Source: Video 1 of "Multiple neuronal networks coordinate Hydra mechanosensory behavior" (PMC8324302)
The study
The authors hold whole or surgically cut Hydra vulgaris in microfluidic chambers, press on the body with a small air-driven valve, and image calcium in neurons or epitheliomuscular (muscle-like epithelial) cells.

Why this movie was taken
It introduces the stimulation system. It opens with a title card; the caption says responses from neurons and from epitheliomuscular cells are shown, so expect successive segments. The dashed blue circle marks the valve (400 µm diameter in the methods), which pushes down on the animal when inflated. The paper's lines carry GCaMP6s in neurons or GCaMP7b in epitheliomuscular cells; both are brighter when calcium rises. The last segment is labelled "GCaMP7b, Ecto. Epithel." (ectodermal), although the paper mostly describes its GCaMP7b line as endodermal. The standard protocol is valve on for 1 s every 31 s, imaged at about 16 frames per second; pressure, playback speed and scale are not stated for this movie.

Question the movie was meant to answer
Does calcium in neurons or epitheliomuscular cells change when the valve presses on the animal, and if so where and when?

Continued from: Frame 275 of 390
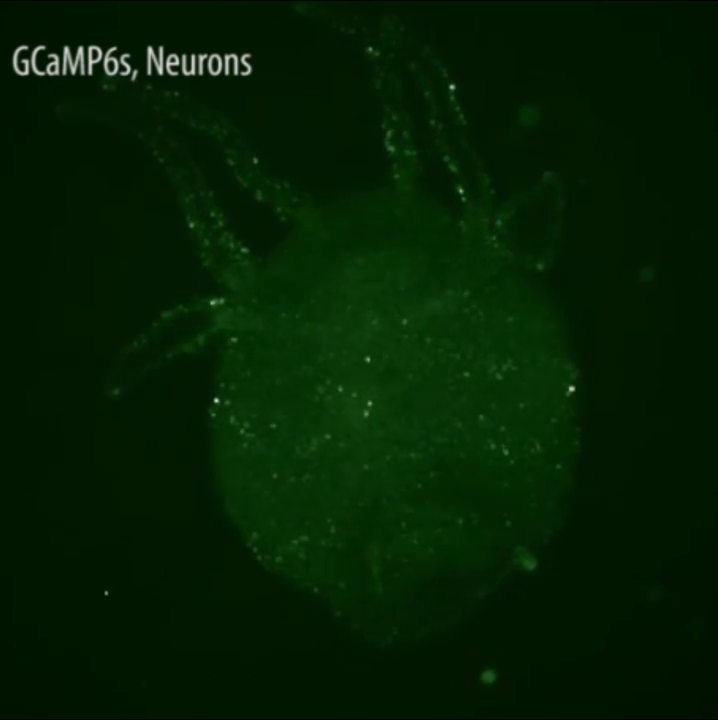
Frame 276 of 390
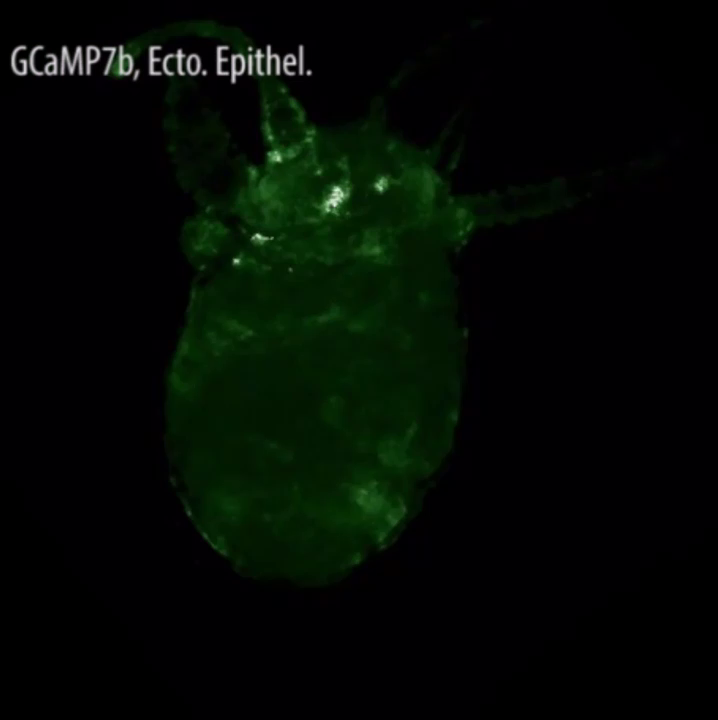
The view switches to the Hydra's muscle: a different animal carries GCaMP7b in epitheliomuscular cells, and with no valve label or circle it appears untouched. Most of the body column is dim, so its muscle cells are probably at low calcium rather than in a body-wide contraction pulse. Brighter cells cluster around the head and tentacle bases, with a weaker patch low on one flank. These could be local calcium activity, uneven GCaMP7b expression or overlapping folded tissue, and one frame cannot tell which.

Thin bright margins along parts of the body and tentacles fit the ectodermal label, but do not exclude endoderm. The layer matters because ectodermal activation should shorten the animal, while endodermal activation should narrow it.

If touch engages the contraction-burst circuit suggested by the foot flash, calcium should rise across much of this dim column. A purely local response would stay near the valve. Because this is another animal, timing against the neurons can be compared only through the press.

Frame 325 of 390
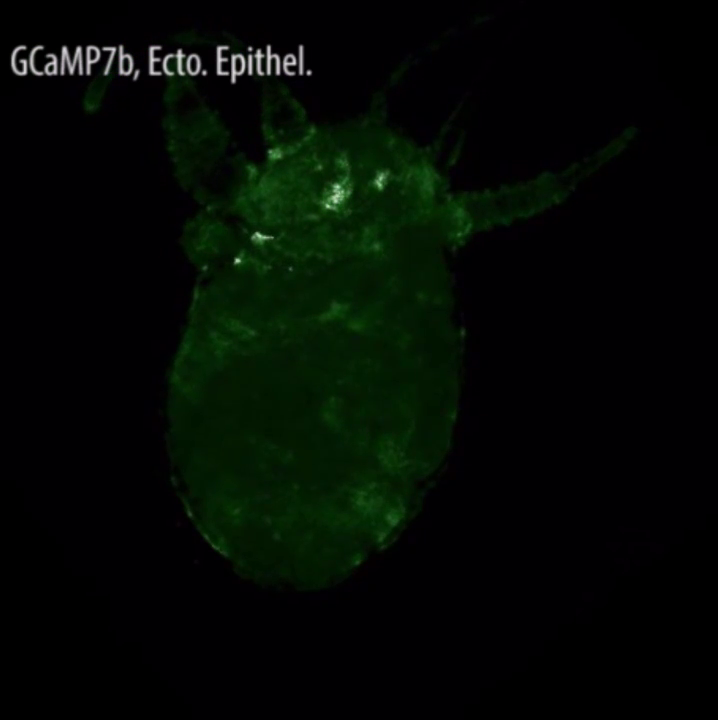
The Hydra's epitheliomuscular sheet stays quiet before any marked press: the body column remains dim, with no body-wide calcium pulse. This gives a steadier baseline than the neuronal segment had, so a sudden rise across the column should stand out. The column is not quite still. It lengthens by about 1.5% and narrows by about 1%, as if slowly relaxing.

The brightest spots around the head and tentacle bases change little throughout. Sustained calcium is possible, but strong GCaMP7b expression or autofluorescent material now seems likelier than the local activity I considered earlier. The weaker patch low on one flank dims gradually, as do cells along one short, conical tentacle near its base. Both changes could be local calcium clearing, because neighbouring tissue hardly moves.

The tentacles act separately from the column. One arching over the head swings its tip downward, while another on the opposite side draws in slightly, bends and brightens. Local muscle activity may drive this, but shortening also packs GCaMP7b together and bending changes focus, so the brightening alone does not show a calcium rise.

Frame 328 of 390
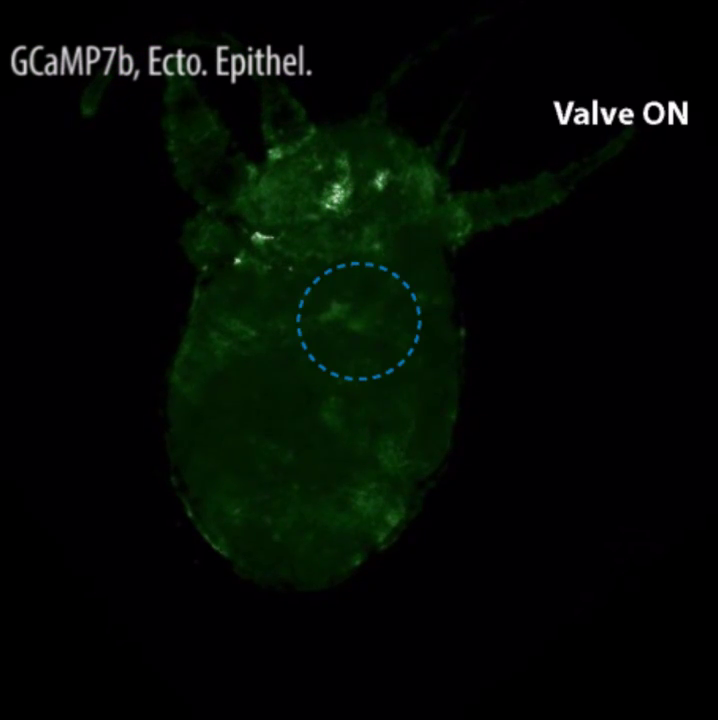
The Hydra is now marked as being touched, but its epitheliomuscular sheet has not yet answered, and nothing shows that the press has reached the tissue: neither the flanks nor the cells inside the circle have shifted. The valve lies over the upper body column just below the head, spanning roughly 40% of its width, so the head, tentacles and foot escape direct pressure. A weak patch of muscle cells inside the circle was already there before the label and stays about as bright, so the touch did not create it. The rest of the column stays dim and keeps its outline.

This is the first labelled frame. In the neuronal animal the tissue was squeezed one frame after its label appeared and the foot flash followed at three frames, so a similar delay would be reasonable here if playback matches. A rise starting at the circle and spreading would favour conduction between coupled muscle cells, whereas a near-simultaneous rise across the column would favour the nerve net or conduction too fast to resolve.

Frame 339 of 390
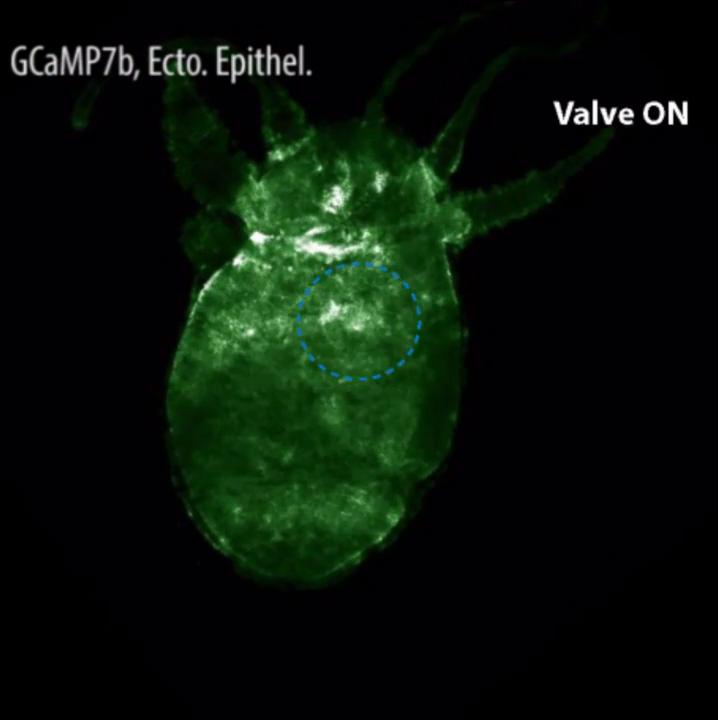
The touch is followed by a calcium rise across almost the whole epitheliomuscular sheet, not just beneath the valve. The press shows in the tissue at frame 330, when one flank bulges and the patch in the circle darkens slightly. One frame later the column and head brighten together, reaching most of their peak by 332. The pressed patch does not lead, and no spread from the circle can be resolved. Near the foot, signal doubles; in the upper column and its junction with the head it roughly triples. The outline widens by only about 2%, so squeezed or refocused tissue cannot explain the distant rise. A nerve-net command to muscle fits, but so does fast conduction through gap junctions: in other work, Hydra lacking nerve cells still contract when pinched, and blocking gap junctions with heptanol stops this (PMC3882753). One press cannot exclude a spontaneous pulse.

Calcium peaks around frames 334 to 335 and is falling almost everywhere by 337, before the tissue springs back at 338. At that moment the cells under the valve step brighter while the flanks move inward, as squeezed tissue returning to shape and focus would do. A local calcium response to release cannot be excluded.

Tentacles differ: one conical tentacle and a short one near the head brighten strongly, while the others change little and stay much dimmer than the column. Some of this follows their movement during the press. The animal does not shorten within the press. The pattern does not identify the layer, since the two layers can be active together in contractions (PMC7452734).

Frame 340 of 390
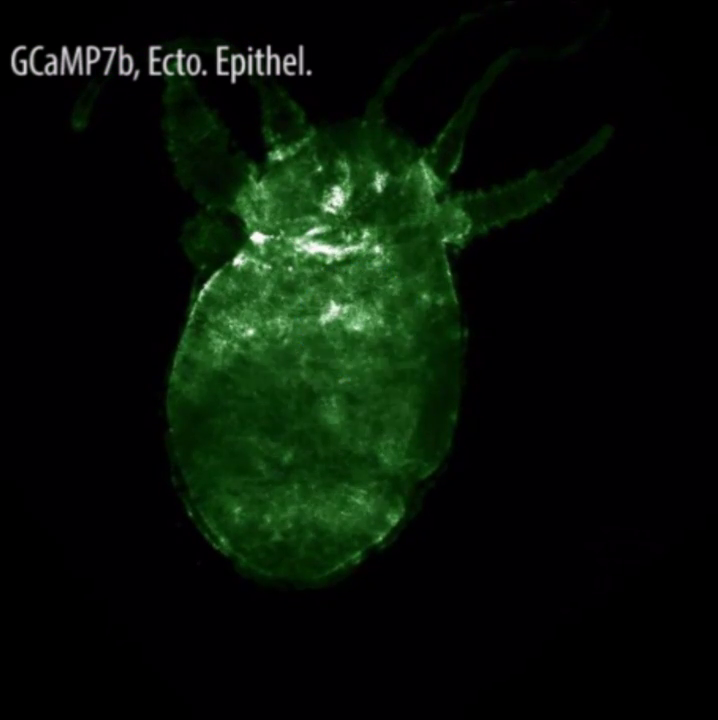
The "Valve ON" label disappears while the Hydra's epitheliomuscular sheet is still partway through calcium recovery, and this single frame shows no new response. The column stays brighter than before touch, and its outline and the tentacles hold still. The tissue had already sprung back two frames earlier, at 338, so pressure is gone. The rise, the peak and the first decline all came while the tissue was held down, so release cannot have started this pulse. As with the foot neurons, the press itself is the likelier trigger.

The bright cells that lay under the valve keep their position and fade only slightly. They are part of a broader band across the upper column that reaches the flank well outside the circle, while a weaker band persists near the foot and the middle is dimmer. Because those cells are now fading in step with tissue that was never under the valve, regional differences in GCaMP7b expression, calcium clearance or focus explain the pattern better than any lasting effect of pressure.

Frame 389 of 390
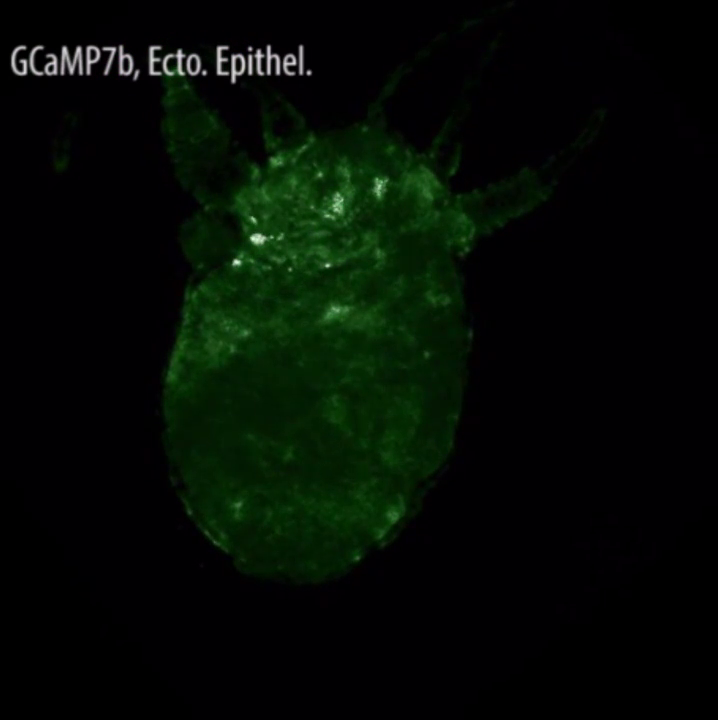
The Hydra's epitheliomuscular sheet recovers from a single calcium pulse, with no second body-wide rise after release. The column dims quickly until about frame 356, then more slowly, as expected when excitation has stopped and calcium clearance and GCaMP7b decay remain. The streaks at the junction of head and column fade strongly, while the brightest spots in the head persist, consistent with high expression or autofluorescence there.

The patch that lay under the valve dims with the rest of its band, and similar cells on the unpressed flank also outlast the middle column. A higher resting signal is the likely reason, since a weak patch was there before touch. Recovery is incomplete: the head and upper column are still about 35 to 40% brighter than just before the press, while the tissue near the foot is almost back.

The column now slowly shortens by about 2 to 3% and widens by about 2%, reversing the slow lengthening seen before the touch. This could be a weak contraction set off by the pulse, lagging far behind the calcium, though recovery from the squeeze or an independent drift in posture is possible. One tentacle tip swings on its own. Touch recruiting foot neurons and body-wide muscle remains consistent with both segments. Without a repeat press or simultaneous recording, neither cause nor neuron-to-muscle order is proven.

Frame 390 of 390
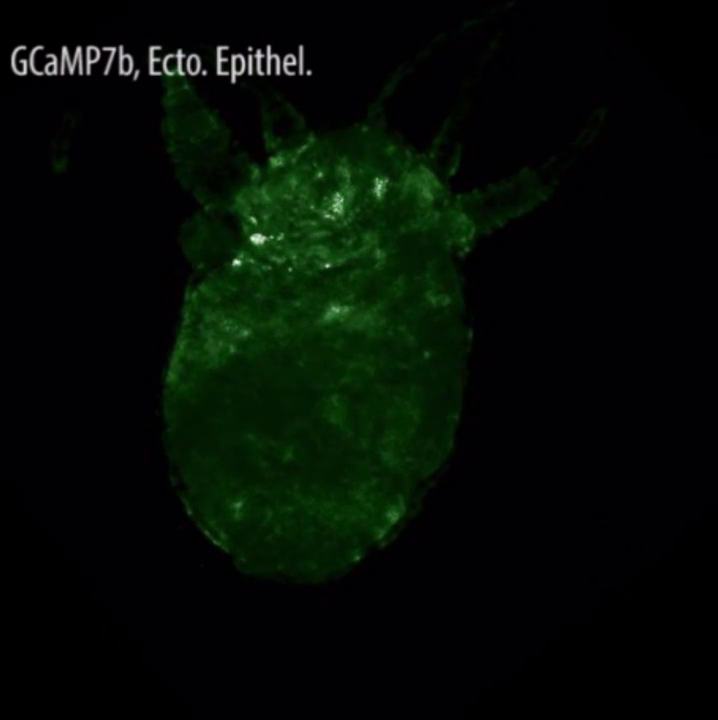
The Hydra's epitheliomuscular sheet did not visibly change over this last single frame: the column stays dim, the upper band and the bright spots in the head hold their brightness, and the body and tentacles keep their outline. The muscle signal has not returned to rest, because the head and upper column remain well above their pre-press level; it is falling too slowly to see in one frame. No new pulse begins before the movie ends.

For the question asked, calcium rose in both cell types within a frame or two of the tissue being squeezed, and well beyond the pressed patch: in the foot-centred neurons of one animal and across most of the column muscle of the other. Each rise was a single pulse that faded without a body-wide response to release. The neuronal animal did not shorten, and the other shortened only slightly and slowly. A touch sensed locally and broadcast through the nerve net, perhaps helped by gap junctions between muscle cells, is the likeliest account, but one press per animal cannot rule out spontaneous pulses. Which cells sense the touch also remains open.

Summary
Hydra's nerve net and muscle-like epithelium can carry excitation well beyond a touched patch of body wall. Frames 91–183 show only the device: the centre valve inflates at frame 140, holds to 153, and is flat by 157. In the neuronal animal (184–275), foot neurons fade before touch. The press is labelled 219–232, but the tissue is visibly squeezed only from 220 to 226. The foot cluster, its adjoining row of neurons and the lower-body bands light up together at 222 and return near baseline by about 250. In a second animal (276–390), the column muscle is dim until a press labelled from 328 and visible in the tissue from 330 to 337. Calcium rises almost column-wide from 331, peaks around 334–335, then falls. Touch probably excites sensors near the valve, and the nerve net, perhaps with gap-junction conduction, recruits foot neurons and muscle. The neuronal animal does not shorten. The other shortens by only about 2–3%, slowly, after release. At frame 390 its head and upper column are still about 35–40% brighter than at 325.

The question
Largely answered for where and when, less so for cause. Calcium rises in both cell types soon after the squeeze, and mostly away from the valve: in foot-centred neurons (dim at 221, bright at 222) and across the column epithelium (dim at 330, rising at 331), with tentacles uneven and mostly much dimmer. Both rises begin while the tissue is held down, so release did not start them. Neurons under the valve dim during the press and recover with release, as expected from tissue pushed out of focus, and show no flash. Each animal here receives one press, and both systems fire spontaneously. The same paper's long recordings make touch a likelier cause. With a press every 31 s, the peduncle neuron trace shows more frequent pulses and a rhythm at the press period that is absent before and after pressing and in an unpressed animal. The epithelial trace shows the same rhythm more weakly, in a line described as endodermal. Separate animals and unstated playback speed leave neuron-to-muscle order and exact delays unresolved.

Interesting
1. The foot neurons that flash after touch were also fading together beforehand (184–218). In other work, peduncle neurons are coupled by gap junctions and proposed to pace contractions (PMC3882753), and their circuit fires first as a burst begins (PMC8144215). Touch may therefore recruit the spontaneous pacemaker. Confidence is moderate for shared cells and low for touch resetting their rhythm. Many presses at random phases, against no-press controls, would test both.

2. The muscle rise appears within about one frame of the squeeze, with no lead at the valve. Nerve-free Hydra still contract when pinched, and a gap-junction blocker stops this (PMC3882753), so the epithelium might sense and conduct the touch itself. Confidence is low, because conduction faster than the frame interval would look the same by either route. Pressing nerve-free animals, gap-junction block, and faster imaging of both cell types in one animal would help.

3. After the muscle pulse the column slowly shortens and widens, reversing its earlier slow lengthening, while the head and upper column stay bright. This may be a weak, delayed contraction. Confidence is low, because recovery from flattening or a drift in posture could contribute. Longer recordings, layer-specific GCaMP with a calcium-insensitive reference, and length and width tracking against no-press controls would test this.

